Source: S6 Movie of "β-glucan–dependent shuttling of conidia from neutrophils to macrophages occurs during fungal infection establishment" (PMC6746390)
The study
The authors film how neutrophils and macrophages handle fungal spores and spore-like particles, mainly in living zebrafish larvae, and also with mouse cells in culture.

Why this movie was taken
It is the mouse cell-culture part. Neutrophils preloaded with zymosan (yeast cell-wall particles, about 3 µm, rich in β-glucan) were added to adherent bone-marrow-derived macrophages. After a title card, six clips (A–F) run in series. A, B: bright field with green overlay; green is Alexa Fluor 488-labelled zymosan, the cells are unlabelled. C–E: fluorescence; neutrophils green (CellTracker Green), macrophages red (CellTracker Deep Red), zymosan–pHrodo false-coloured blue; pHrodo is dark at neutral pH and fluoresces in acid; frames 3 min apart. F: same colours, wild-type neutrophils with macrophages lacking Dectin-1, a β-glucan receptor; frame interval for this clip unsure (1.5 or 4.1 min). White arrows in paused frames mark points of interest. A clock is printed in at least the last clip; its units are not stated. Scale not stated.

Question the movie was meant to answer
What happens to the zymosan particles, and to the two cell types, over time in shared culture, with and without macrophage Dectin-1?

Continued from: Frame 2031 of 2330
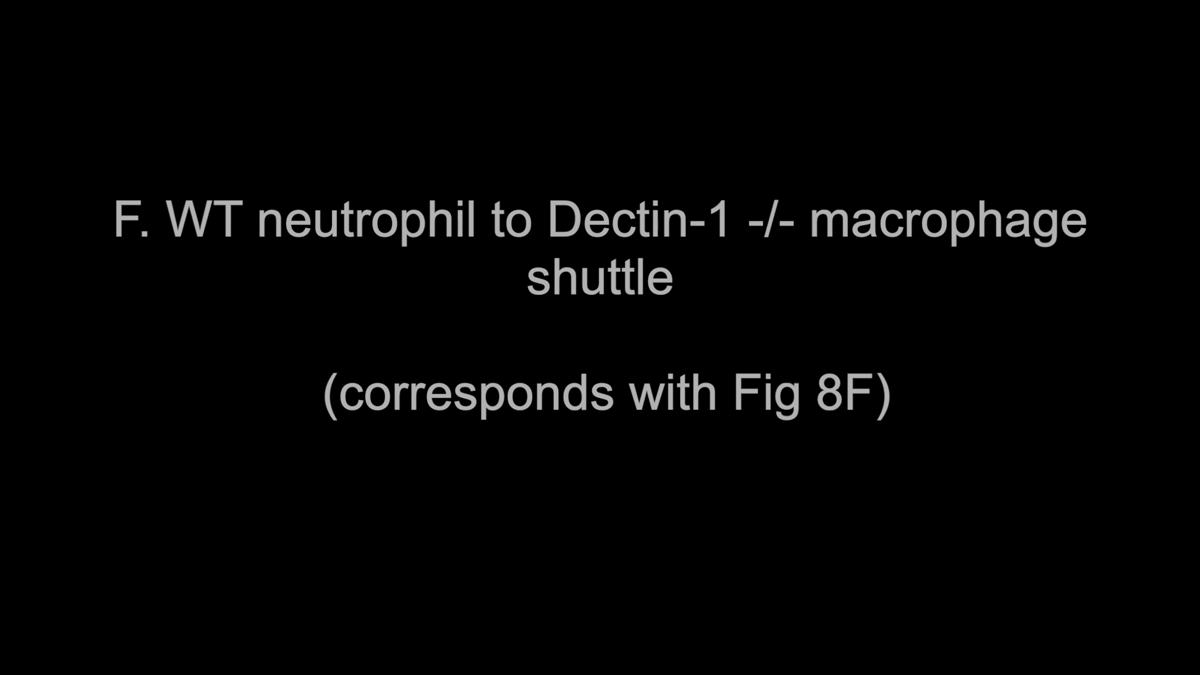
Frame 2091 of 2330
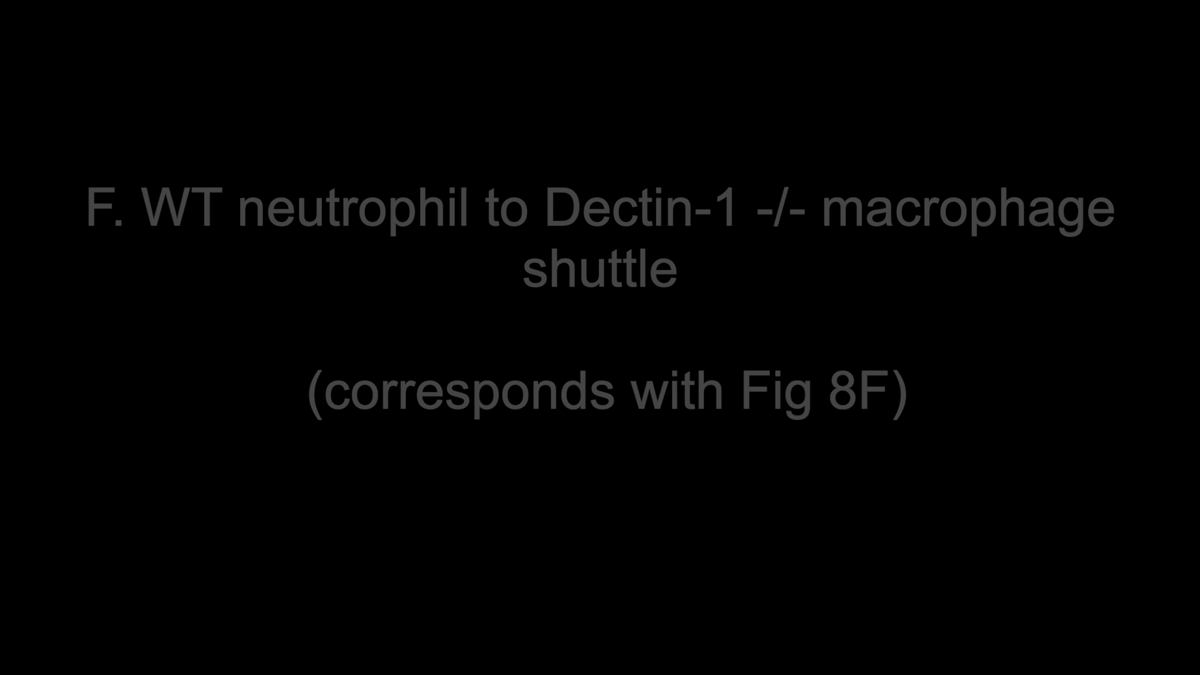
The Dectin-1-deficient macrophages and their wild-type neutrophil partners are still out of view, because the card for clip F stays up and then fades, so this interval says nothing about whether zymosan moves without the receptor.

The coming clip can be read for two separate steps. In other work, Dectin-1 helps macrophages bind and engulf zymosan, and Syk signalling downstream of it also promotes maturation of β-glucan phagosomes. A macrophage lacking it could therefore fail to take the particle, or take it and acidify it slowly. Only a zymosan–pHrodo spot that leaves the neutrophil and later sits inside macrophage dye would show uptake. A spot that was dim in the neutrophil and then brightens there would show acidification; one already bright in the donor would not. Because the clip's frame interval is uncertain, its speed cannot be compared safely with clips C–E.

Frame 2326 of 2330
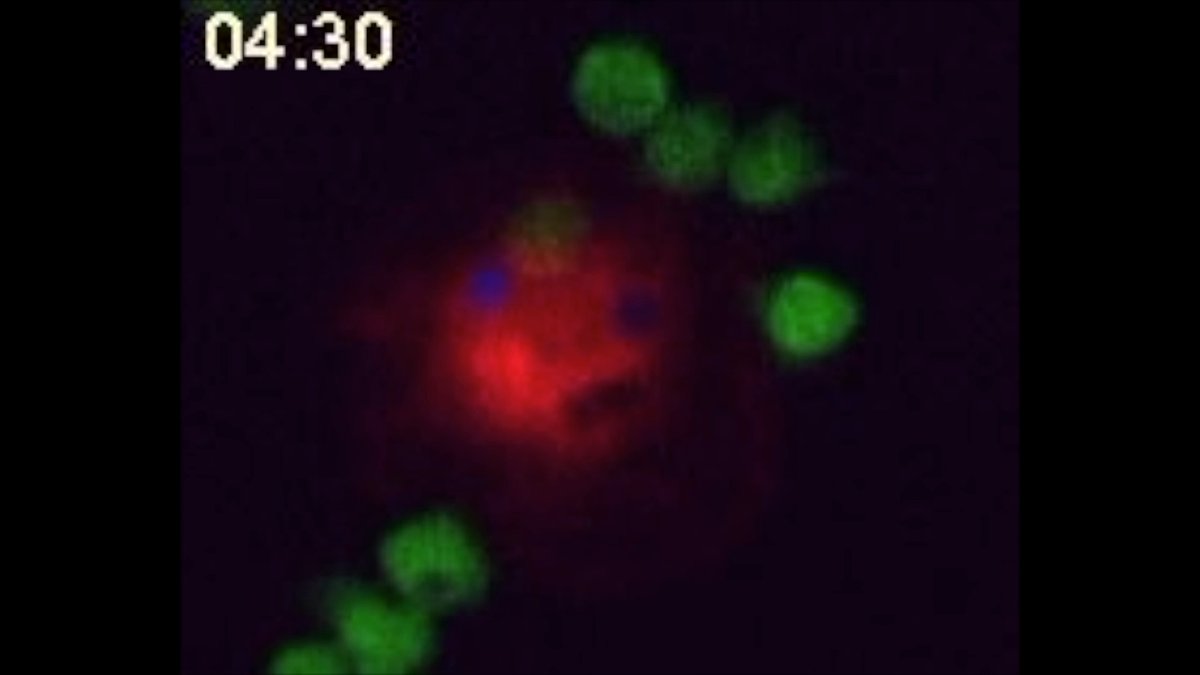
The Dectin-1-deficient macrophage takes zymosan from an intact neutrophil, and exit and capture are followed through successive steps. Until clock 40:30 the donor holds a particle in a round, CellTracker-free space without evident pHrodo signal, as in a near-neutral phagosome. At 34:30 this space lies at the donor's edge with faint macrophage dye beside it, but no transfer follows, so this approach is not enough. At 42:00 the donor's border is left concave, and the particle lies just outside, ringed by faint macrophage dye. At 43:30 a macrophage arm spans the gap, with the dark particle in it and its tip still on the donor; by 45:00 the arm has withdrawn and the particle sits at the edge of the macrophage's thick body. Release and capture are thus closely coupled, within about 4.5 min by the printed clock, though brief exposure to medium remains possible.

Weak pHrodo fluorescence stands clear of its surroundings from about 55:30 and levels off around the hour, so acidification begins roughly 10 min after capture. The donor stays round and dye-filled. Macrophage Dectin-1 is therefore not strictly required for uptake or early acidification; other receptors probably suffice, but efficiency is untested.

The macrophage's brighter particle was there from the start, so its origin is unknown.

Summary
Neutrophils hold zymosan in phagosomes, and on contact a macrophage can take over a particle while the neutrophil keeps its body. In clip A (frames 181–741), a neutrophil-like cell parts from its zymosan at a macrophage's tail tip and leaves view, and the macrophage hauls the mass up its tail. It had earlier gathered loose particles with no donor. In clip B (811–1231), a loaded neutrophil, followed from the start, gives a macrophage one spot (1013–1045) and crawls on, nearly empty.

With each cell type dyed, clip C (to 1476) shows a dark particle at the neutrophil's border at clock 2 and inside the macrophage by 4, acidifying from 5. In D (1551–1791), a particle half outside the neutrophil at clock 8 is at the macrophage's edge by 9 and strongly acidified by about 18. In E (1861–2021), macrophage dye rings the cargo at 18, and it is in the macrophage by 19. In F (to 2326), a Dectin-1-deficient macrophage captures a particle at 42:00, draws it to its thick body by 45:00, and weak pHrodo signal follows from about 55:30.

Many contacts transfer nothing. The membrane step itself is unresolved, and later donor health is unknown.

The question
Partly answered. Some zymosan passes from neutrophil to macrophage, stays there and, in C, D and F, becomes more acidic. Neutrophils in B to F stay whole, and those in C to F keep their dye, so cell death is not an evident requirement. B (811–1231), D (1551–1791), E (1861–2021) and F (2091–2326) are the best evidence; C is close behind, while A leaves the donor's fate uncertain. No macrophage-to-neutrophil transfer was seen, but the clips are selected.

Macrophage Dectin-1 is not strictly required for uptake or early acidification, on one example. Its effect on frequency or speed is untested, and direct transfer is not separated from brief release and re-uptake.

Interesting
1. Macrophage dye surrounds the particle while it is still at the donor (E at 18; F at 42:00, then an arm spanning the gap at 43:30). The macrophage may reach out and pull cargo from the neutrophil, or catch it as it is released. Sure of the dye ring and, in F, of the arm; pulling is a guess. Test with fast 3D imaging of both membranes and an impermeant dye in the medium to reveal exposure.

2. A macrophage draws cargo along a thin tail while its tip and body stay almost still (A, 481–741). Tails may collect distant particles. Sure of the travel, unsure whether the cargo is inside. Test by quenching extracellular Alexa Fluor 488 with trypan blue, and by inhibiting dynein or actin flow.

3. Neutrophil cargo ranges from dim (C, F) to strongly fluorescent (a third neutrophil in E), yet both dim and already fluorescent particles are transferred. Release may not need a fixed phagosome pH. Fairly sure of the variation, though focus contributes; the inference is tentative. Test with ratiometric pH probes and NADPH-oxidase-deficient neutrophils, counting transfers per contact.

